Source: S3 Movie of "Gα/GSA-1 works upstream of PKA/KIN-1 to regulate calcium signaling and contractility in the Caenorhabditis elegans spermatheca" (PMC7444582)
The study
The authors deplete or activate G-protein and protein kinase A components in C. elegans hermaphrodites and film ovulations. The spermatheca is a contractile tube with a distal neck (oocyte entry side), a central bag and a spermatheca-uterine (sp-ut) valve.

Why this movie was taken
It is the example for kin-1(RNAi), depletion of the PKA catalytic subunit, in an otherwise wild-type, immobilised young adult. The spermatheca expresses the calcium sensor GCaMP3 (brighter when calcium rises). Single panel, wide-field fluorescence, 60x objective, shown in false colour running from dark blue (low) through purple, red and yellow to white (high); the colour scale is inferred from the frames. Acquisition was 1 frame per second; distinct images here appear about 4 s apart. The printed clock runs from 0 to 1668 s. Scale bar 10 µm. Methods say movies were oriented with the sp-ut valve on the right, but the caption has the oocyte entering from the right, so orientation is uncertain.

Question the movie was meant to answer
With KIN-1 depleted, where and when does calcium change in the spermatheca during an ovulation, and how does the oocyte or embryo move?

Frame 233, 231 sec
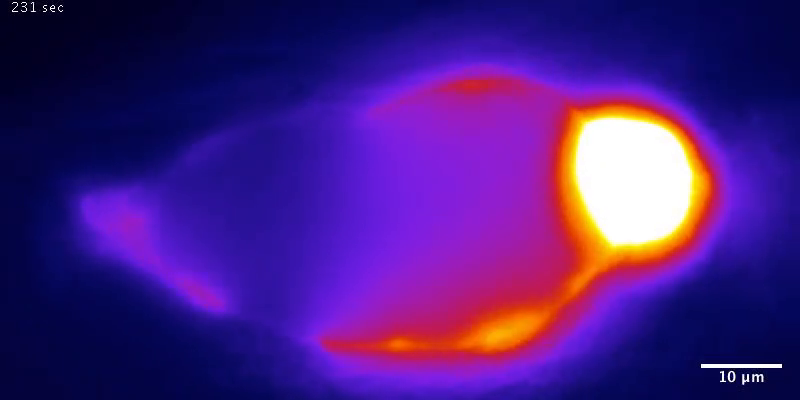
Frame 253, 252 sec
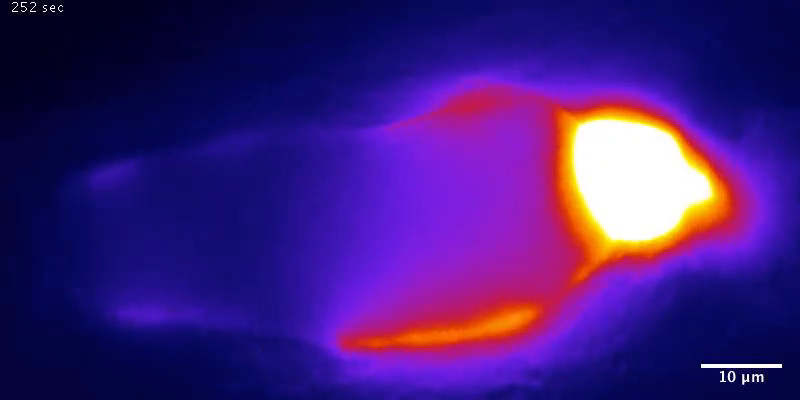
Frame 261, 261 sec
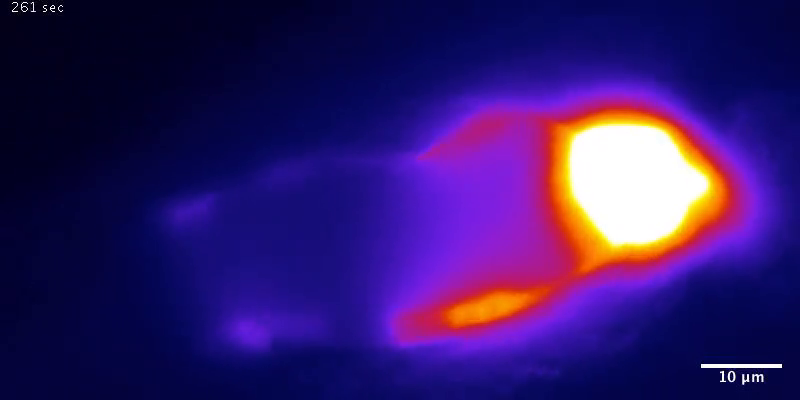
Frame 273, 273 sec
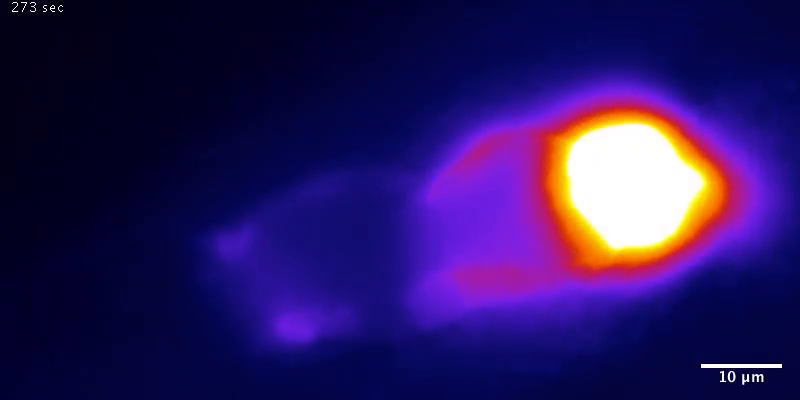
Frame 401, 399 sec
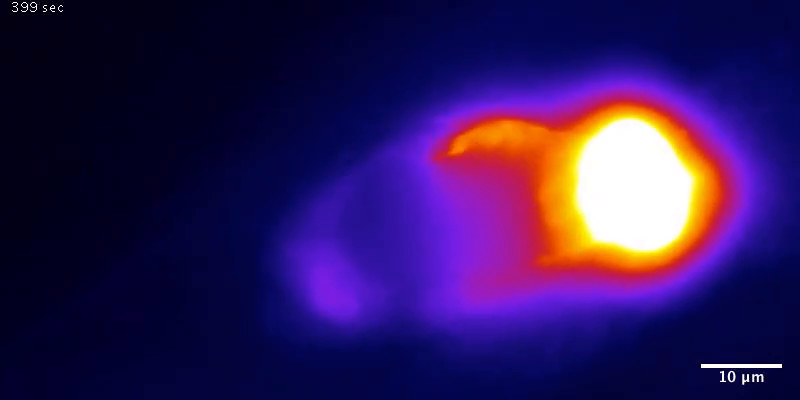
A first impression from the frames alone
The leading bag wall switches sides after the first pulse, and the first leader never leads again. In the first valve-side bag pulse (about 219-261 s), GCaMP3 is by far strongest along one wall, the lower one in the printed frames, from mid-bag to the valve. That wall falls steeply by 273 s. In the second pulse (about 381-525 s) and the third (about 1335-1572 s) the opposite wall leads and saturates. The former leader joins strongly only next to the valve, even though it is stretched again after 1250 s. The notes record unequal walls but not this swap. A long refractory state is one explanation: depleted stores, desensitised IP3 receptors, or cells damaged or unloaded at the first release. The switch suggests that bag cells fire as independent units with memory rather than as one coupled sheet. Rotation of the tube about its long axis is the main alternative, because the organ changes orientation between the pulses.

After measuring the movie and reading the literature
Stronger calcium wall switches once between pulses
In one worm depleted of protein kinase A, one wall of the sperm-storing tube had the stronger calcium signal in the first of three pulses and the opposite wall in the other two; the cause is untested, and the first wall is not shown to be exhausted.

What cannot be tested comes first. There is one kin-1(RNAi) movie, with no cell marker, no depth and no strain measurement. Cell identity, mechanism and dependence on PKA are therefore untested.

The spermatheca is a sheet of contractile cells around the oocyte. In this animal the valve stays lit while the oocyte is pushed back and later re-enters. The lower wall of the proximal bag is the stronger in 1 of 3 pulses and the upper in 2 of 3. In pulse 1 the lower wall rises from 50 to 169 between 213 and 231 s and the upper from 62 to 101. In pulse 2 the upper saturates while the lower reaches about 98; in pulse 3 the lower stays at or below about 54. This is one reversal of a 3- to 8-fold difference in rise.

The swap is one of strength more than of timing. The lower wall leads pulse 1 by 0-6 s and the upper leads pulse 3 by 6-9 s, one or two or so distinct images, while in pulse 2 the upper has no time lead. Both walls rise every time.

A half turn of the tube between pulses 1 and 2 is unlikely: the upper patch is followed without a break and stays brighter at rest. Between pulses 2 and 3 the evidence is weaker, because the forward and backward tracks do not meet at one point. A partial roll is not excluded.

A refractory first wall is not shown. The lower wall flashed at 156-168 s and fired again at 219 s, and in pulse 3 it rises from 24 to 57 in a fixed box, against 11 to 20 outside the tissue. Its dimness late on probably owes something to thinning, bleaching, focus and glare.

None of 4 other movies shows the swap, and only 2 could. The control keeps the same stronger wall; an apparent swap there was a moving patch. In kin-2(RNAi) both walls fire together and saturate.

The paper reports proximal bag calcium tied to backward motion and re-entry, but its kymograms merge the walls. S2 Fig, a summary statistic by its legend, was not opened. The nearest precedent is inx-12(RNAi), with asynchronous cell-by-cell pulses and reversing oocytes. What remains new is a single description in one animal.

My reading, at about 50%, is unevenly shared release whose strongest cells differ between pulses. That load selects them is inference. Tracking marked cells in volume across several kin-1 and control animals would decide.

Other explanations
1. Focus, thinning, bleaching and glare as the main cause of the apparent swap: about 20%; a likely contributor to pulse 3. For: lower edge contrast over brightness (12 px step over peak, x 480-515) about 0.14 at 1287 s versus 0.35 for the upper wall; the lower wall's fall at 261-273 s coincides with rapid retraction of the bag (left edge x 161 to 206), so it may be partly mechanical or optical. Against, for pulse 2: about 0.21 for the lower wall at 285 and 612 s, equal to the upper at 612 s (calculated); fixed colour scale cannot explain the upper wall's saturation.
2. Lasting refractory or damaged first-firing cells: about 10%. For: the lower wall never regains its pulse 1 level. Against: lower-wall flash at 159-168 s, then firing at 219 s (same cell not proven); renewed rise in pulse 3, about 2.4-fold against 3.4-fold in pulse 1.
3. Rotation, so that the same cells dominate every time: about 12%. Against a half turn: continuous upper patch between pulses 1 and 2, stable resting asymmetry. Not excluded: a partial roll, since the lower patch track moves from y 325 to 267 during 228-276 s, and a roll between pulses 2 and 3, where the tracks do not meet.
4. Scale or splice artefact: about 3%. A registration jump near 118 s lies outside the pulses.
5. Something else: about 5%.

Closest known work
PMC3650001 (opened, passages): nearest. In inx-12(RNAi) (n = 4 there), every spermathecal cell can pulse, waves are asynchronous and non-directional, and oocytes change direction several times before returning to the ovary or proceeding. Same: unevenly shared pulses together with reversal. Differs: gap junction depletion, not kin-1; normal ovulation there is a distal-to-proximal wave. Left as new: only the description that in one kin-1(RNAi) animal the stronger wall changed once between three pulses.
PMC7444582 (source, opened): the pulses and reversals, collapsed along the organ.
PMC6473838 (opened, passages): review; stretch displaces SPV-1, activating CDC-42, which raises calcium. This makes a load-based choice plausible; no swap in the passages read.
PMC11518831 (not opened; abstract opening): forces depend on anatomy and ovulation state.
PMC5317010 (not opened; abstract opening): local spikes and tissue waves coexist in a fly epithelium.

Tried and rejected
Fixed upper and lower boxes in control S1 seemed to show the same swap (45/90 at 118 s to 143/75 at 301 s). The wall-resolved view showed a proximal patch moving through the boxes: its upper part is stronger throughout, and the wall distal to it is modestly stronger below throughout. Rejected.
S4 ratios changed between pulses in a fixed window (upper above lower in 19 of 27 pulses), but the organ moves through the window, and a window following the tissue was saturated on both sides. Rejected as either a repeat or a clean negative.
The first edge finder lost the lower wall in pulse 3; replaced and checked with fixed boxes and profiles.
The standard ImageJ Fire table fitted poorly in part of the range; an empirical one was used.
Tests needed but not possible here: cell tracking with a marker, volumetric ratiometric calcium, strain measurement, and more kin-1(RNAi) and control animals.

